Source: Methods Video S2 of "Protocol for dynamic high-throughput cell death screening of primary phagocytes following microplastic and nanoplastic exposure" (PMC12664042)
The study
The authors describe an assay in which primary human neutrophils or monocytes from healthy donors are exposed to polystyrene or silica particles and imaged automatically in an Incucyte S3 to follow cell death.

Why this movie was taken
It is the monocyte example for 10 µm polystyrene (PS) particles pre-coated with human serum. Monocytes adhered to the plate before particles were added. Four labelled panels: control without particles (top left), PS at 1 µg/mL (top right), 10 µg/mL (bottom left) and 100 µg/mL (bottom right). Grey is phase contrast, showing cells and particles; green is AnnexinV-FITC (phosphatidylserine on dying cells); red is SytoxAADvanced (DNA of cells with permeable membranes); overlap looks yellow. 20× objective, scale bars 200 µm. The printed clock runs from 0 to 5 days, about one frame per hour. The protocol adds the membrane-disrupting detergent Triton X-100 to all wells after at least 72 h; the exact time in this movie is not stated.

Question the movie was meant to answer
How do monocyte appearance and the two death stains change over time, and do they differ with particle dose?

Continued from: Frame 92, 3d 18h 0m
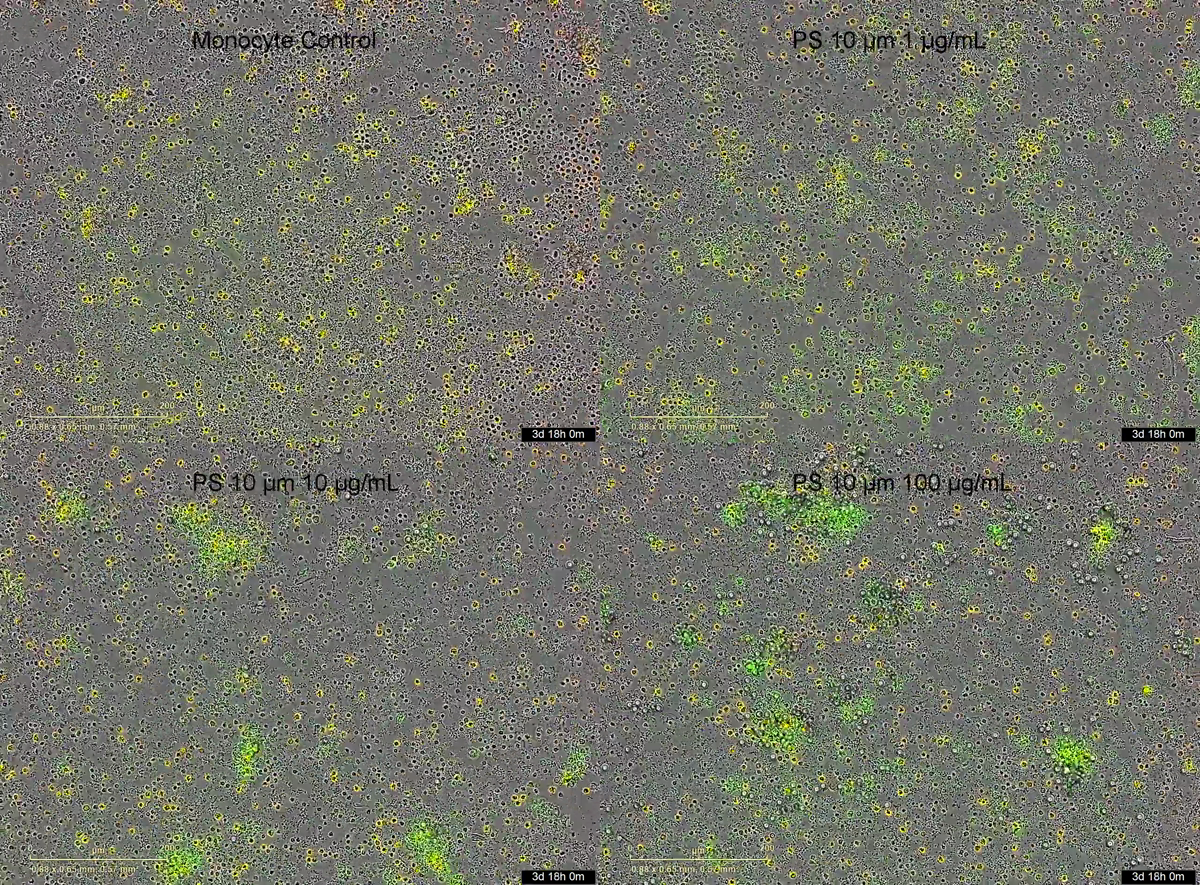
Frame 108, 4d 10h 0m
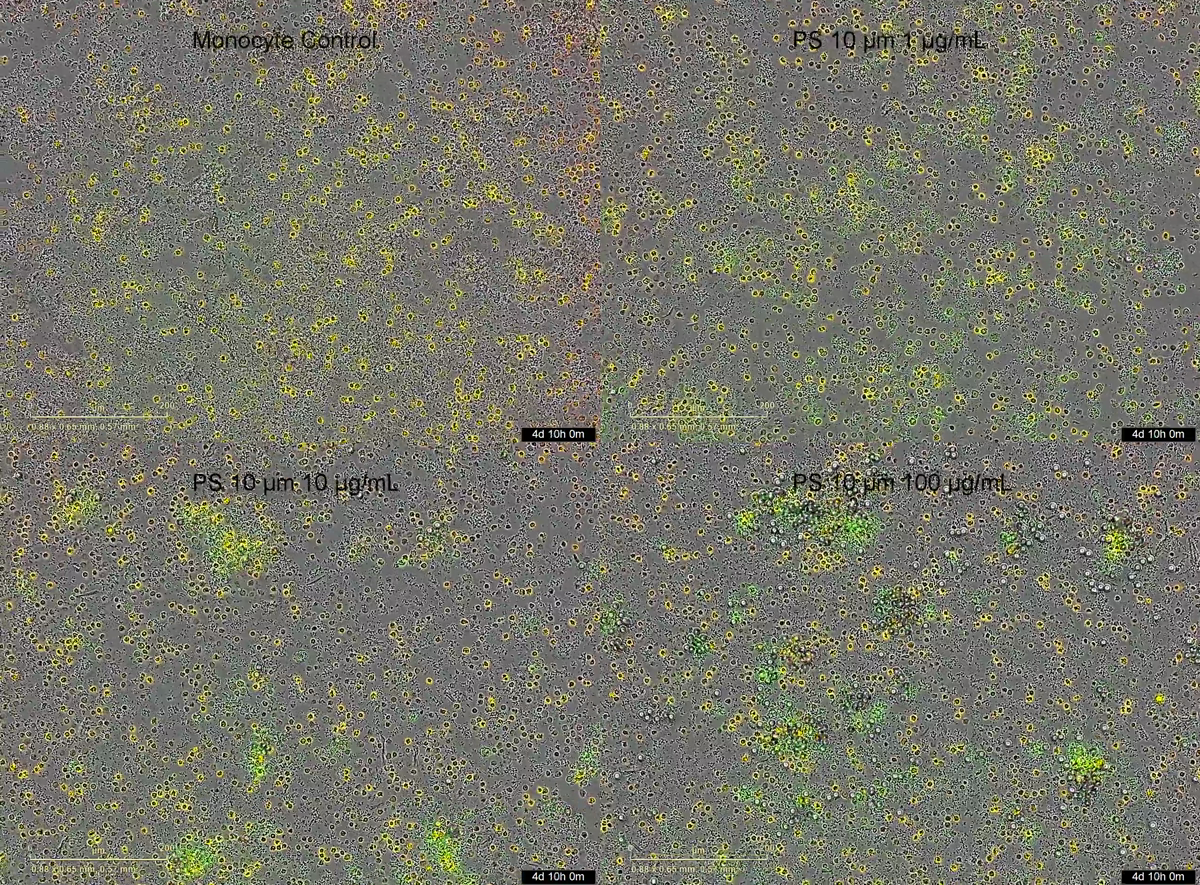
Motility has stopped among the bead-exposed cells: within about two hours of the disturbance at 90 h, whole fields become nearly identical from hour to hour, and until 106 h clumps at all three doses keep their outlines and spacing, apart from a shared framing shift of about 20 µm. The change is starkest at 1 µg/mL, where cells were still rearranging strongly. This makes Triton killing much likelier than I allowed, since plate handling alone should not halt crawling for 16 h.

In the bead wells, double-stained single cells rise by more than half over these hours while clumps fade, so death is spread across the field. In the control, the stained area grows by about half, and many unstained round cells lose their dark interior and become pale outlines, as emptied cells would. Detergent normally opens membranes within minutes; this slow course could mean that serum or plastic weakens its action, or that Sytox enters slowly. Many bead-well cells remain unstained.

AnnexinV dims in most clumps, baring beads in the upper 100 µg/mL mass. Lipid extraction or loss of cell remnants would fit; efferocytosis by living neighbours would not. Control cells settle more gradually, possibly as loosened corpses drift.

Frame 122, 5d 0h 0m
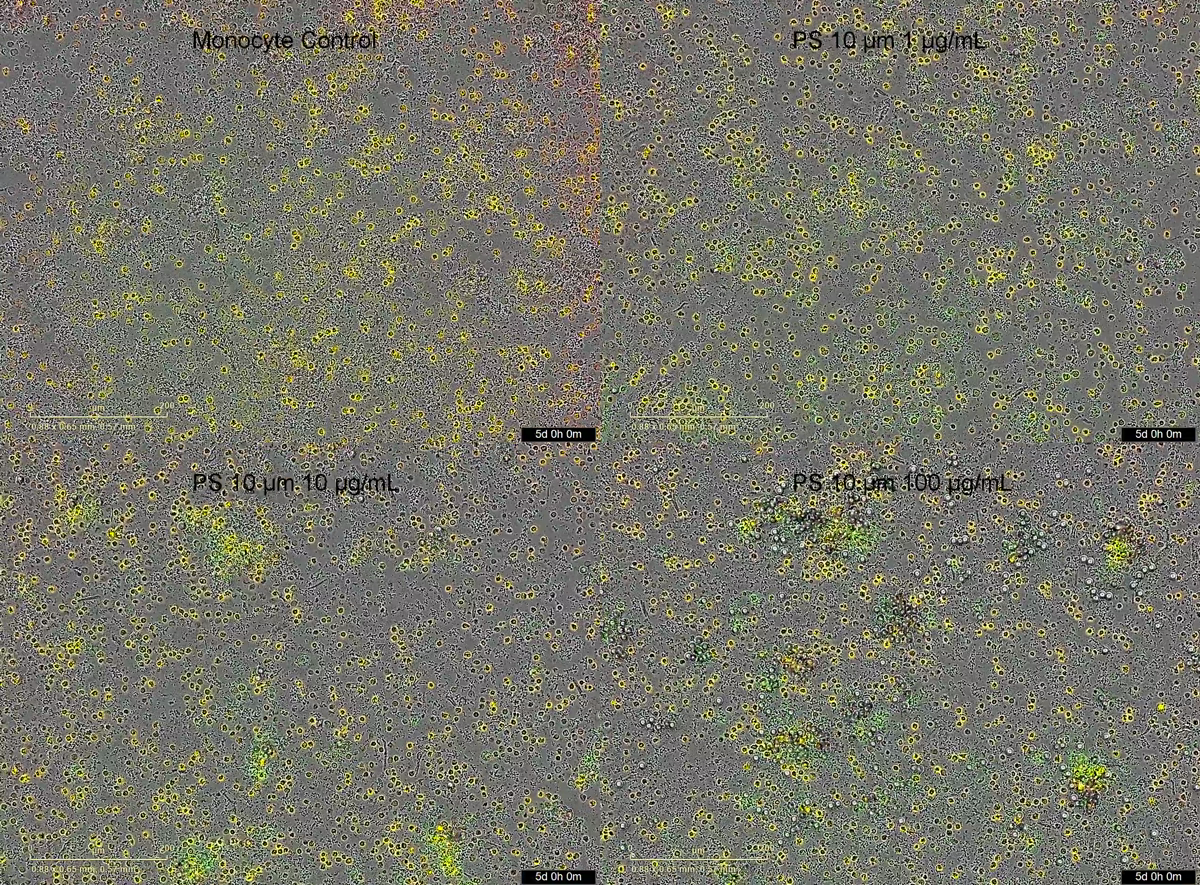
The wells now look like fixed remains rather than living cultures. From 106 to 120 h, bead clumps at all three doses keep their shape and spacing, and even single stained cells at 1 µg/mL hold their positions, so the arrest after 90 h is lasting and supports Triton killing. Some stained control cells still change places, probably loosened corpses drifting.

AnnexinV keeps fading gradually in the clumps, most clearly in the upper and central masses at 100 µg/mL, where former AnnexinV-rich areas become double-stained or show bare beads. Continued lipid loss fits, as does late Sytox entry into packed cells; dye bleaching could contribute. Double-stained single cells still increase in every bead well, by about 15% to a third, so Sytox entry has slowed but not finished. The dose order of total staining has disappeared: the control now has the largest stained area.

The late staining therefore reflects the probable detergent endpoint. The bead effect is best read in the first two days, when clump-centred death rises with dose; by 89 h, control ageing and loss of stain from 100 µg/mL clumps had already narrowed the contrast. Engulfment of beads was never demonstrated.

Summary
Serum-coated beads act as gathering points for adherent monocytes, probably through Fc and complement receptors. At 0 h, unstained round and irregular cells lie among the beads. By 3-6 h, clumps containing AnnexinV- and Sytox-positive cells form in every bead well, about 6, 23 and 38 per field at 6 h against 2 in the control. At 100 µg/mL they merge, stretch and tighten until about 33 h, then mostly reshape in place; at 10 µg/mL they keep joining and splitting until about 82 h. At 1 µg/mL, early clumps disperse, and many small knots form from about 48 h. Unstained living cells probably supply the pulling force. Clumps turn from AnnexinV-rich to double-stained up to about 32 h, as apoptosis followed by secondary necrosis would, then become AnnexinV-rich again from about 41 h at every bead dose. Few-µm grains carpet all wells during the first day and, clearest at 1 µg/mL, are later swept into AnnexinV-bearing heaps. Control cells elongate, slow down and steadily accumulate double-stained cells, as ageing cultures do. Between 89 and 90 h all wells are disturbed together. Bead-well movement then stops, double-stained single cells increase and AnnexinV fades in clumps through 120 h, probably after Triton.

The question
Largely answered in kind, not in amount. Appearance changes from dispersed cells (0 h) to bead-cell clumps whose number and size rise with dose. Stained area at 26 h is about 0.9, 1.6, 5.0 and 7.9% of the field from control to 100 µg/mL. The time courses then differ: at 100 µg/mL staining peaks around 20-41 h and falls, while the control and 1 µg/mL keep rising, giving about 2.7, 4.1, 4.2 and 5.4% at 89 h. The dose contrast therefore narrows before the probable detergent step and is lost afterwards, when the control has the largest stained area. Single double-stained cells are as frequent in the control as between clumps late on, so not all death is bead-related. One field per dose, a sparser control at the start, framing shifts, changing haze, Sytox dimming and an unstated Triton time prevent estimates of percentage death or a toxicity threshold.

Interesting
1. Clumps stretch, recoil and sometimes travel about 100 µm in hours, then freeze together after 90 h, suggesting that living monocytes haul beads and corpses. Fairly confident for active pulling, less for its mechanism. Test with actin-labelled cells, actomyosin inhibitors, and uncoated or complement-depleted coatings.

2. Early death is concentrated in clumps while most nearby cells stay unstained. Bead contact may kill locally, or living cells may collect neighbours that were already dying; the movie cannot separate these, and some beads sit beside unstained cells. Track single cells at minute intervals, recording bead contact before AnnexinV onset, and add pre-labelled dying cells to see whether they are gathered.

3. AnnexinV without Sytox need not mean early apoptosis here. The late AnnexinV-rich knots at 1 µg/mL grow as cells sweep up few-µm grains, and grain-rich ground there binds more than twice the AnnexinV of bared ground by 88 h. The grains could be platelets, which can expose phosphatidylserine (PMC8417220) and have no nucleus, or apoptotic fragments; fresh apoptosis and corpses losing DNA also remain possible. The sweeping is fairly certain, the grains' identity is not. Test with platelet (CD41), nuclear and caspase labels, and platelet-depleted cells.

